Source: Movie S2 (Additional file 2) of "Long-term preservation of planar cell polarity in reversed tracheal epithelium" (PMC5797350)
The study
In adult male Wistar rats, the authors cut out a tracheal segment three cartilages long, turned it end to end and sewed it back in place. They ask how this affects planar cell polarity, the shared orientation of cells within the airway lining.

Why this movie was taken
It examines transport along the tracheal surface in the inversion group, 2 months after surgery. The trachea was removed and cut into strips about 2 mm wide along its long axis, and fluorescent microspheres (red) in culture medium were poured onto the inner surface. Cells and cilia are not labelled. One field is shown at a time, with a printed label: first "Normal Region" (not inverted), later "Treated Region" (the inverted segment). Recorded at 50 frames/s on an upright fluorescence microscope; labelled as played at ×0.5 speed. No clock is visible. Scale bar 25 µm. Which image side faces the pharynx or the lung is not stated.

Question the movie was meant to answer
In which direction, if any, do microspheres move over the normal region and over the inverted segment, and how do the two compare?

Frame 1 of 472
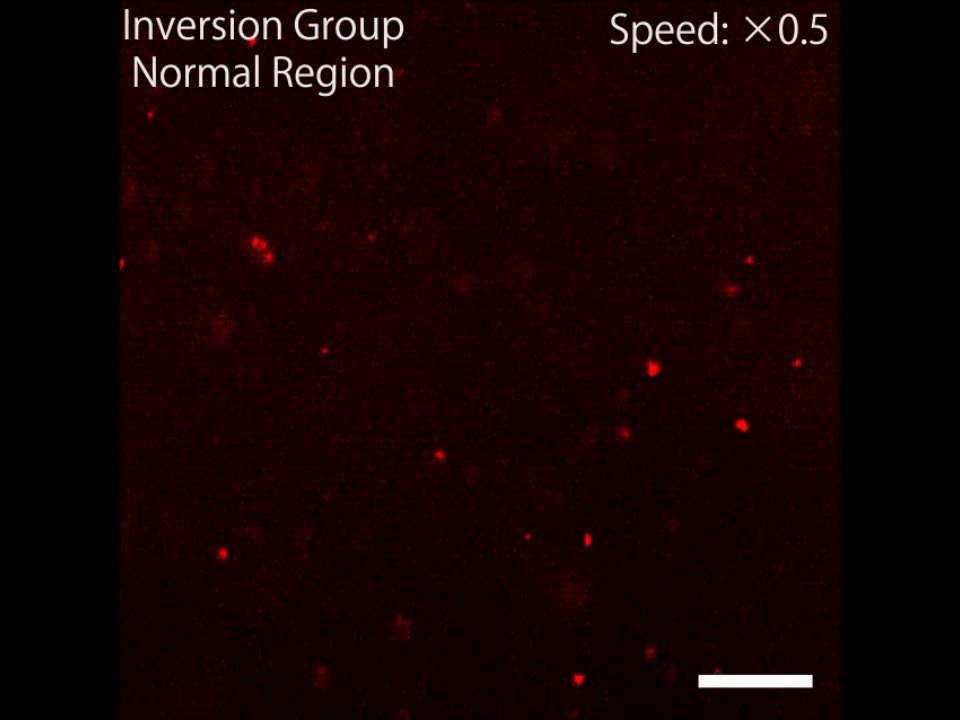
The unseen living part here is the tracheal lining, a pseudostratified epithelium in which multiciliated cells sit among secretory cells, with basal cells beneath. In a healthy trachea, each multiciliated cell beats its many cilia with a fast effective stroke and a slower recovery stroke, pushing fluid and mucus toward the pharynx. That works only if the cilia point the same way within and between cells. Work in other ciliated epithelia and in mouse airway links this to core planar polarity proteins such as Vangl and Frizzled, which collect on opposite sides of each cell and guide basal body orientation.

Turning a segment end to end sets its built-in polarity against its neighbours. Two months later, its cells could still drive flow backward, could have realigned, or could have lost coordinated flow. The microspheres report the net flow the cilia produce, not the beat itself.

This first field is the non-inverted epithelium, the animal's internal reference. Single microspheres and a small clump are scattered above it, some sharp and others blurred, so they probably float at different heights, and those nearest the cilia should report their drive best. One still frame cannot show whether the cilia are moving them, or which way.

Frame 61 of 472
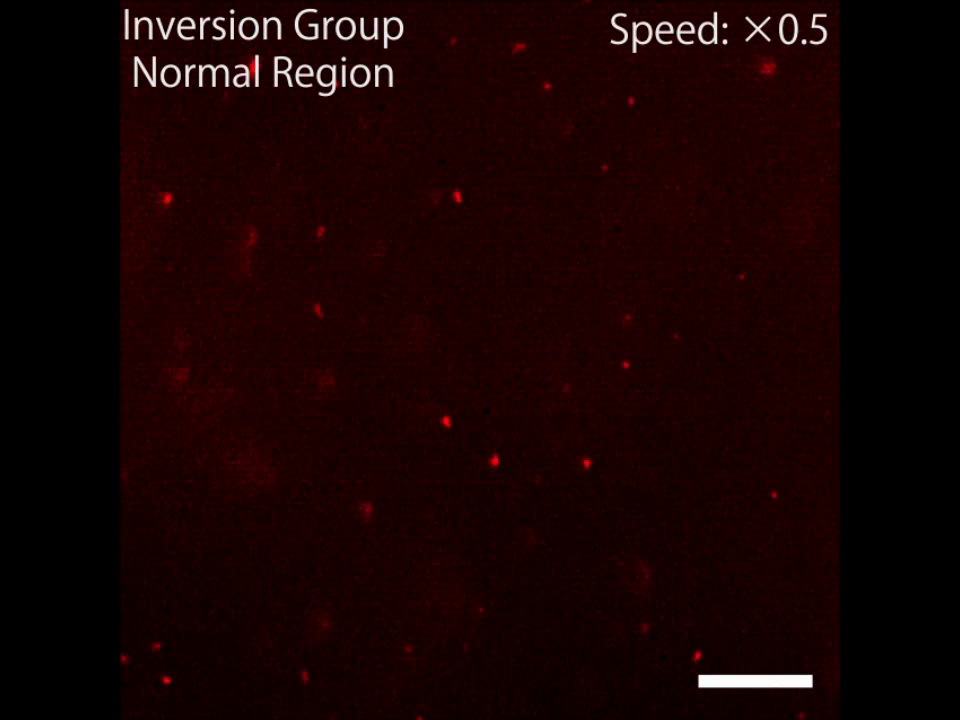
The cilia of the normal region are probably driving steady, coordinated transport. Nearly every microsphere I could follow travels the same way, up the field with a slight sideways drift. The small clump crosses the upper part of the field and leaves, while new microspheres enter from below. A typical one covers about 57 µm in these 60 frames, which hold about one second of recording, so the flow runs at close to 60 µm/s. Individual speeds spread from about 30 to 80 µm/s, fastest along one side of the field and slowest along the other, without stalls or reversals.

Such parallel paths, over an area many cells across, are what aligned effective strokes should produce. Individual beats average into smooth flow in the fluid above; the sideways gradient could reflect uneven cover of ciliated cells or different heights above them. In a healthy trachea this would run toward the pharynx, but the field's orientation is not stated. Medium still drifting after the pour could also carry microspheres in parallel, and this field alone cannot exclude that. For now, this upward direction is the reference for the inverted segment.

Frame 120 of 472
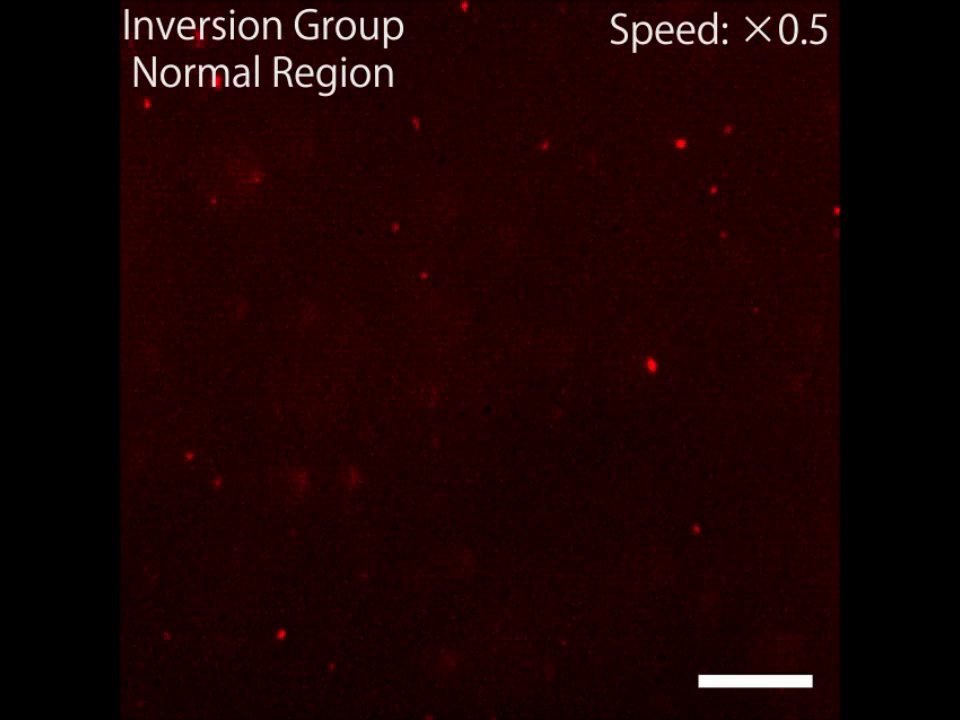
The cilia of the normal region probably keep driving the same directional transport. Microspheres still move up the field on nearly parallel paths while others enter from below, and none that I could follow reverses.

The flow stays close to 60 µm/s, and its unevenness is mostly one of place. Microspheres along one side of the field still run at about 65 µm/s and those along the other at about 50 µm/s, with single ones between roughly 30 and 80 µm/s. A few ease off as they rise through the upper field, most clearly near the end of this stretch, but at least one other speeds up.

Such spread would be expected above living airway lining, where patches of multiciliated cells alternate with non-ciliated ones and flow speed changes with height above the cilia. Motion left over from the pour should fade everywhere together. The nearly unchanged field-wide speed over these two seconds or so argues somewhat against that, though it is a short time. Without cilia in view a passive contribution remains possible, but the shared direction persists.

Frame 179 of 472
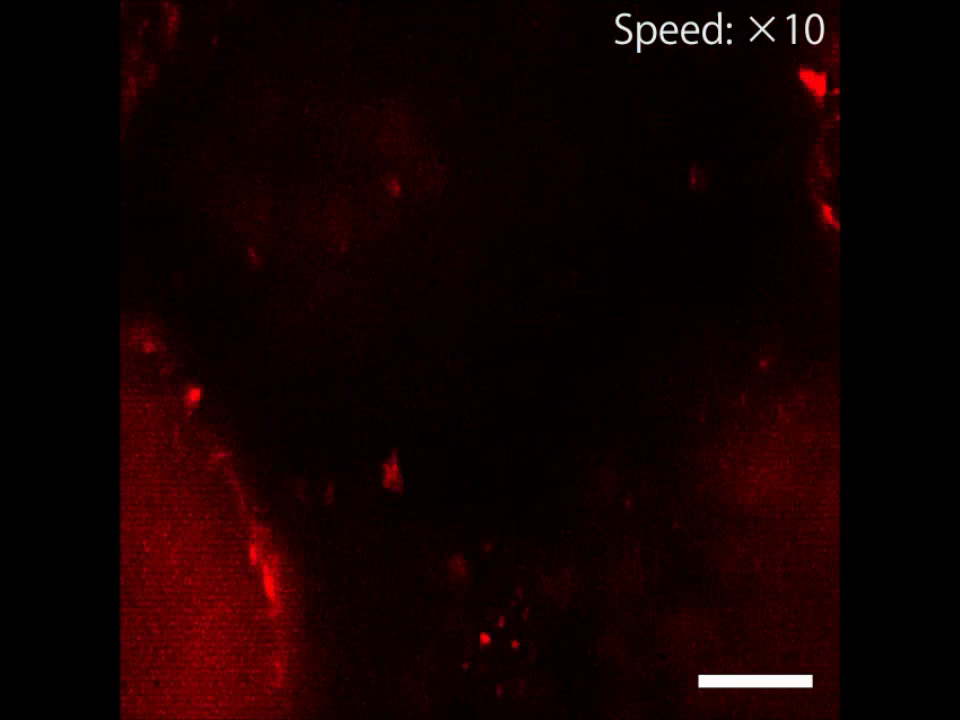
The normal region's cilia are probably still carrying free microspheres the same way at first, because the tissue stays put while they pass. The region label is gone and playback is marked ×10. For much of this stretch one patch remains in view. Its diffuse glow and a group of microspheres along one side hold their places, so these are probably stuck to cells or mucus. Free microspheres beside them rise about 20 to 28 µm per frame step. If a step is about 0.4 s, that is again close to 60 µm/s.

The focus then sinks into the same patch and returns, showing a lobed, mottled surface with beaded strings of microspheres along its border. Only in the last few steps does the view travel, by over 200 µm, with the tissue rising through it. A smooth, diffusely glowing area with a sharp rim of bright material then comes in.

This could be a fold or scar at the join between segments, with microspheres or mucus caught along it; in healing airway, scarred epithelium can be poorly ciliated and clear particles badly. Autofluorescent tissue or suture material could look similar. Ciliary direction cannot be read during the travel itself.

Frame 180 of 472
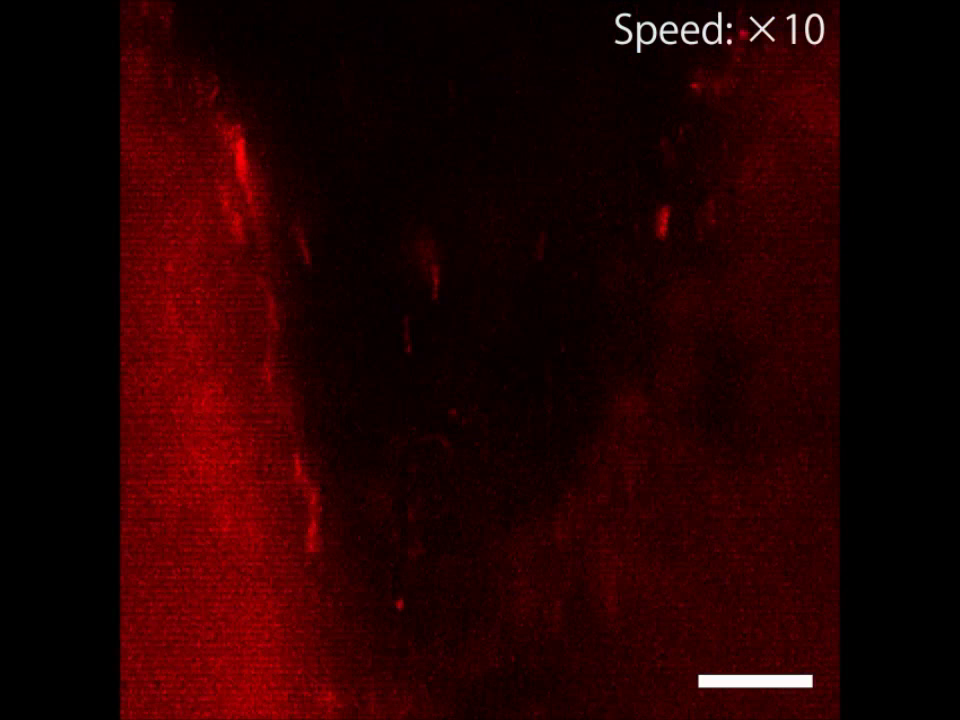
The lining probably did nothing measurable in this single frame step; the view simply moved further along it. The glowing area and its bright rim shift together by about 90 µm, far more than the 20 µm or so that flow like the normal region's would cover in one ×10 step, so this is mainly travel across the tissue. The microspheres are drawn into short streaks roughly along that travel, which fits blur from the moving view and says nothing about ciliary direction.

The new stretch does add to the picture of the surface. A second, weaker glow now covers much of the opposite side, leaving a dark, narrowing gap between the two. This would fit raised or folded mucosa on both sides of a groove, perhaps near the join, with microspheres or mucus held along the sharper edge. Differences in focus or tissue autofluorescence could produce the same pattern, so scarring remains a guess, and so does any loss of cilia here.

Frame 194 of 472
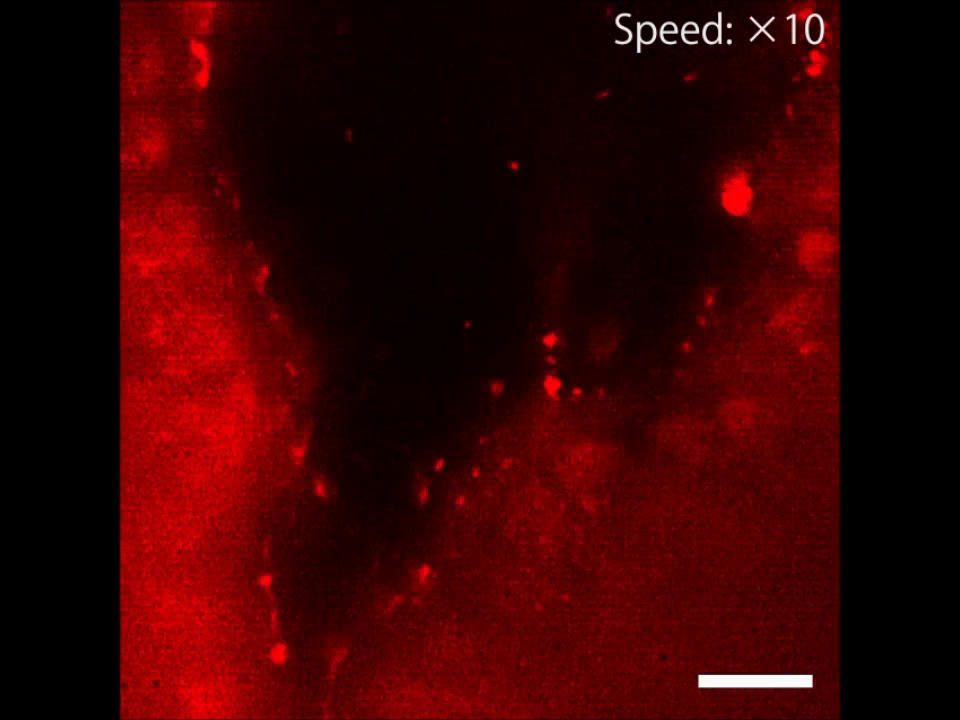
The lining keeps changing as the view travels along it, and no ciliary direction can be read. If the ×10 label is exact, about 6 s pass here, long enough for flow like the normal region's to carry a free microsphere more than the field's width, so tissue travel and transport stay mixed.

What this stretch does show is retention. Microspheres and clumps gather along the rims on both sides of the dark gap, not just the sharper one, while its interior holds few. Some sit in beaded strings, which would fit sticky mucus strands, though no mucus is labelled. The rims probably belong to folds or an uneven healing join that traps particles, and poor ciliary clearance there could help, but simple settling against ridges would look similar.

My earlier "narrowing gap" was too simple: it widens, then closes to a wedge as the opposite glowing side spreads across the lower field, probably because the view reaches the end of the groove.

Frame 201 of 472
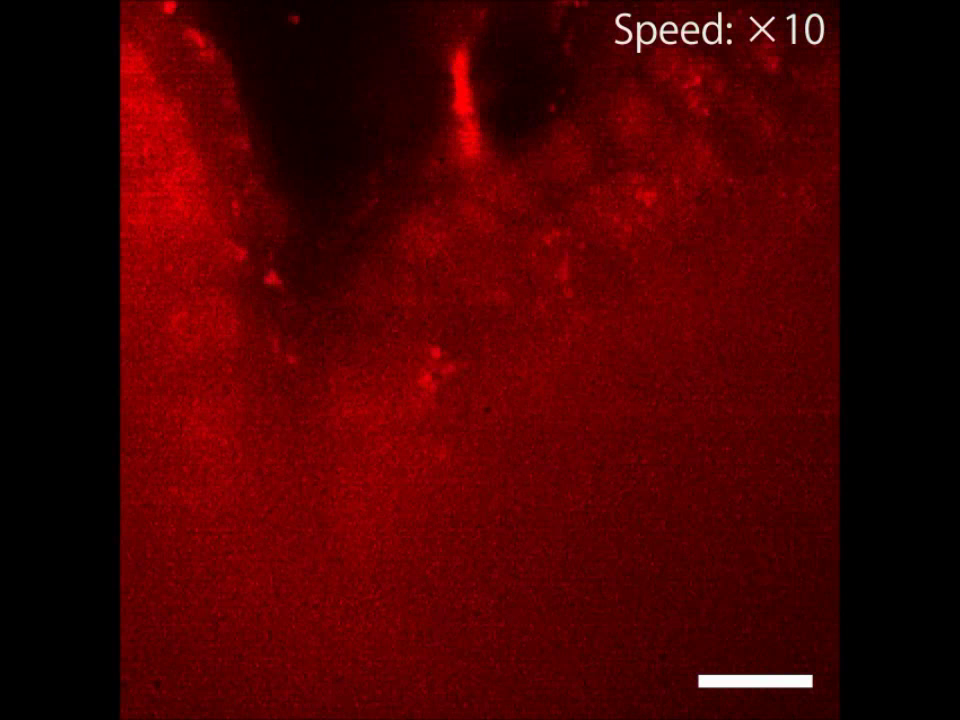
The tissue's shape, more than its cilia, explains this interval: the view reaches the closed end of the groove, where the two raised sides merge. The dark wedge retreats and continuous diffuse glow takes over the lower field, supporting my earlier guess about the groove's end, though a focus change across its sloping walls could contribute.

A bright upright strand about 25 µm long comes into view on the groove's edge. Over the last few frames it shifts together with the surrounding glow, so it is probably anchored to the lining rather than carried by flow. It could be the crest of a small fold, mucus packed with microspheres, or suture material.

Microspheres still gather along the rims at first, then few sharp ones remain over the smooth glow. That need not mean cilia cleared them, because this surface is probably out of focus. Ciliary direction remains unreadable here, and no label yet marks the inverted segment.

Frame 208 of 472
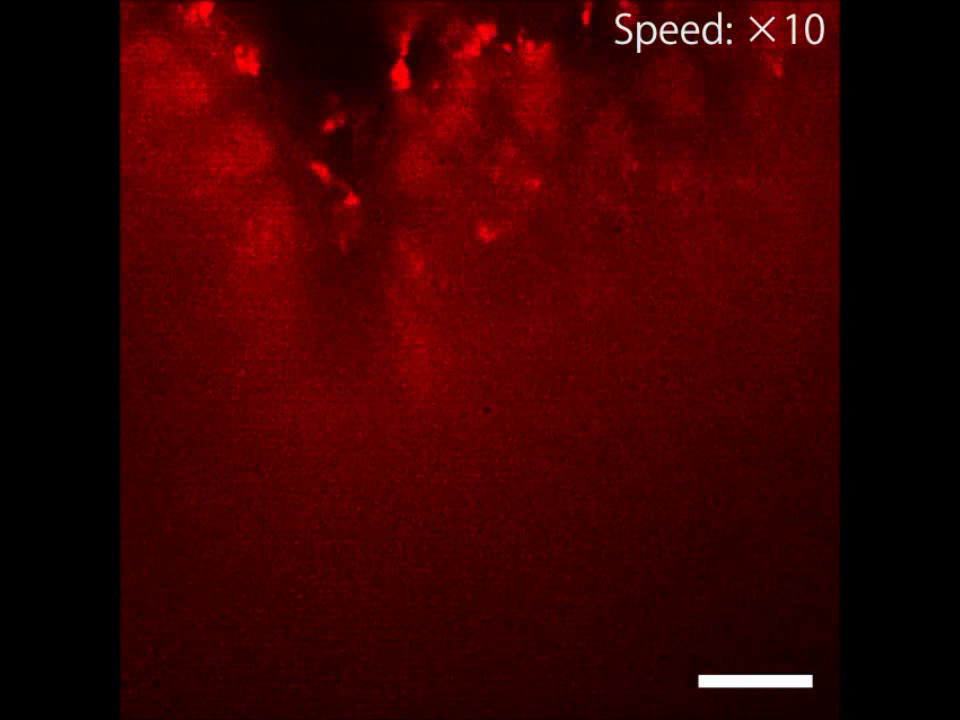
The lining still shows no readable ciliary transport, but it now looks like a sloping, uneven surface with microspheres held along it. Sharp microspheres keep appearing along the border of the dark wedge while the neighbouring tissue stays a diffuse glow. That border is probably where the focal plane cuts the slope, rather than a true ridge that collects particles, so my earlier reading of retention at the rims needs softening.

The wedge broadens again before narrowing, so I was too quick to call it the groove's closed end. The bright strand breaks into beads, which favours clumped microspheres, perhaps in mucus, on a small crest over a single suture fibre. It rises roughly 20 µm with the wedge over the last few frames, as attached material would when tissue or focus shifts.

The rounded patches, roughly 10 to 17 µm across, could be small mucosal bumps or blurred clumps. Only a few isolated microspheres lie in the dark gap.

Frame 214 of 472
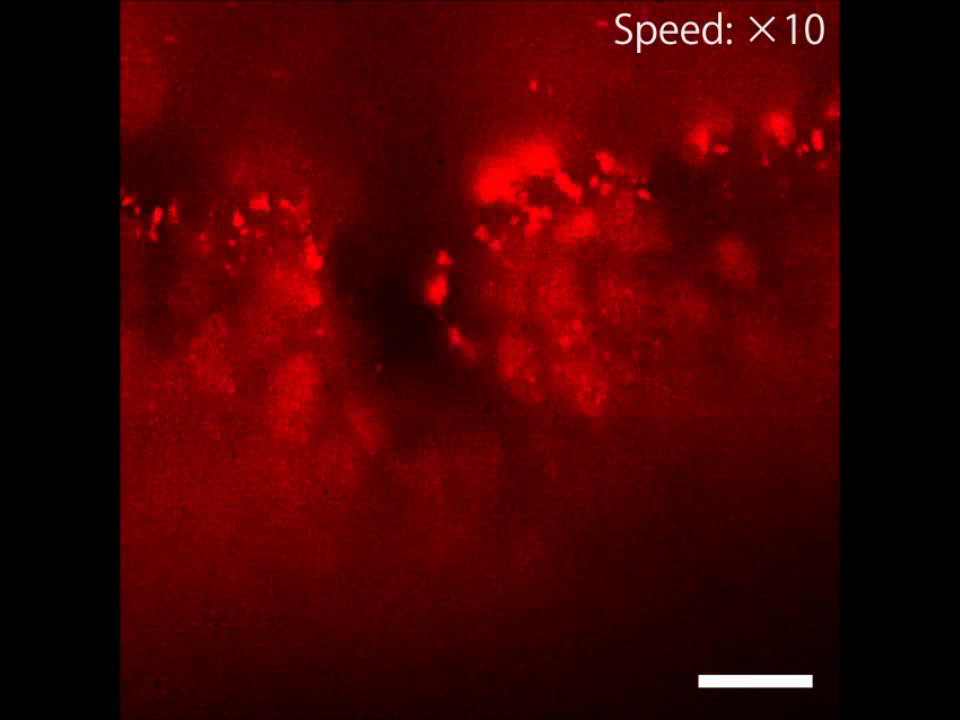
The lining here is probably an uneven, cleft surface holding microspheres in place, with no ciliary transport that can be read. The dark wedge, its strand and the bordering microspheres all move about 50 µm down the field together, reversing their recent rise. Such a shared shift fits moving tissue or changing focus, not reversed ciliary flow.

By the end, sharp microspheres form a broken band across the field with diffuse glow on both sides, which supports a focal plane cutting a slope. The wedge now looks like a rounded pocket between two lumpy mounds. A cluster 20 to 30 µm across comes into view on one mound's shoulder, probably clumped microspheres, perhaps bound in mucus.

The strand keeps changing from beads to a thin curve, then a compact clump and beads again. That argues further against a rigid suture fibre and suits a flexible mucus thread, or different heights of one clump coming into focus. Poor clearance at a healing join remains possible, but unproven.

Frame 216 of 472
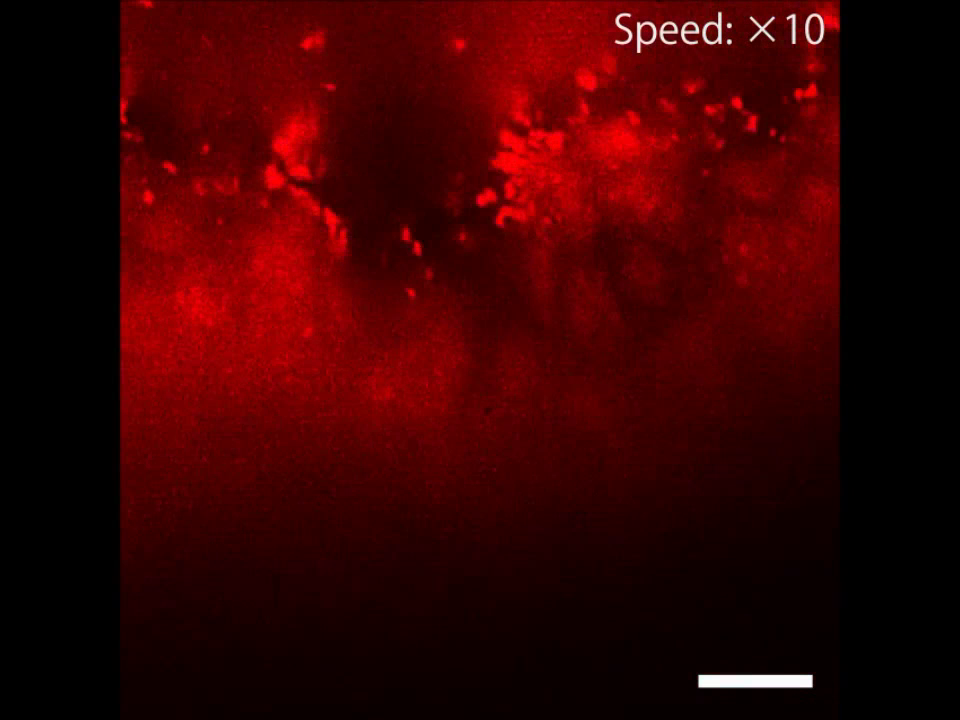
The lining probably dips into a pocket here, with microspheres lying along its wall, and still no ciliary transport can be read. The sharp microspheres now trace a nearly continuous U, down one mound, across the pocket's floor and up the other, while few lie in the dark interior. This supports a focal plane cutting a curved, particle-covered surface.

The strand shrinks to a compact pair and is then lost, with separate microspheres sharp along the floor, while the neighbouring mound shows first a thin chain and then a dense, resolved cluster about 15 to 20 µm across. My reading of the strand as one flexible mucus thread was therefore too confident; different microspheres coming into focus could explain its changes.

At ×10, these two steps span about 0.8 s, and individual microspheres cannot be matched across them. The dense cluster could reflect mucus binding, settling or weak clearance at a join; these frames cannot choose.

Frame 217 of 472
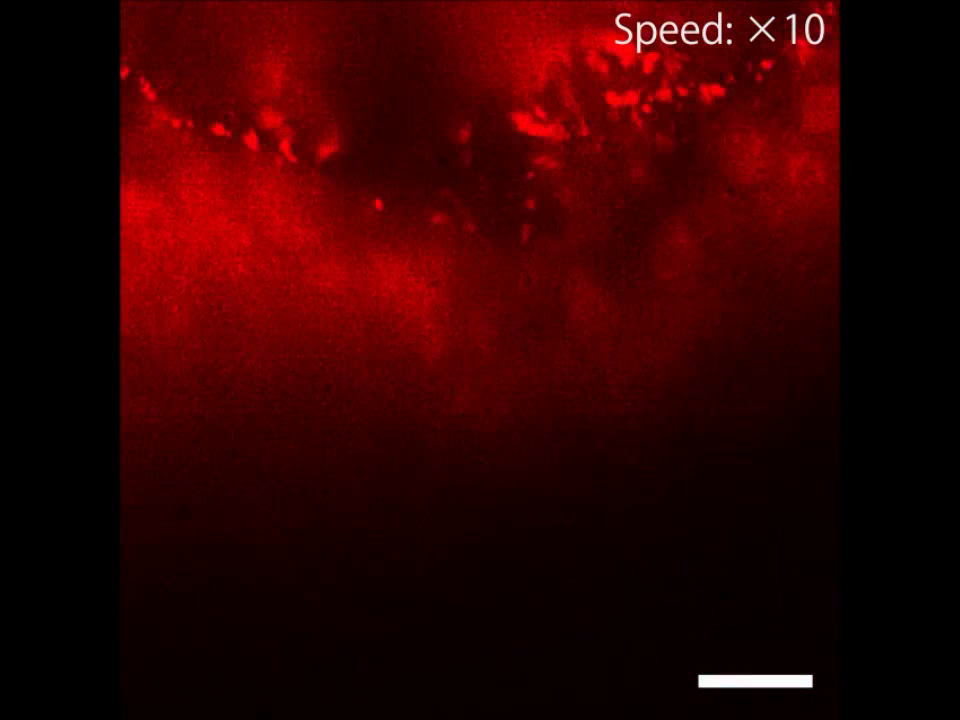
The lining probably still holds microspheres along a sloping pocket wall, and this step gives no readable ciliary transport. The sharp U flattens into a shallower V, and its floor rises about 15 µm. The diffuse tissue glow rises too, while the lower field darkens. If one step is about 0.4 s, that is close to the normal region's flow in speed and direction. However, the tissue glow moves as well, and the microspheres change pattern instead of keeping their spacing, so tissue travel or a focus change along the slope is likelier than cilia carrying them.

The dense cluster on the neighbouring mound gives way to a short compact bar, with more sharp microspheres further up the same side. I therefore gave that cluster too much weight as a single clump: microspheres are probably spread over the slope at several heights. Such a coating could mean poor clearance or simple settling, and nothing yet identifies this as inverted epithelium.

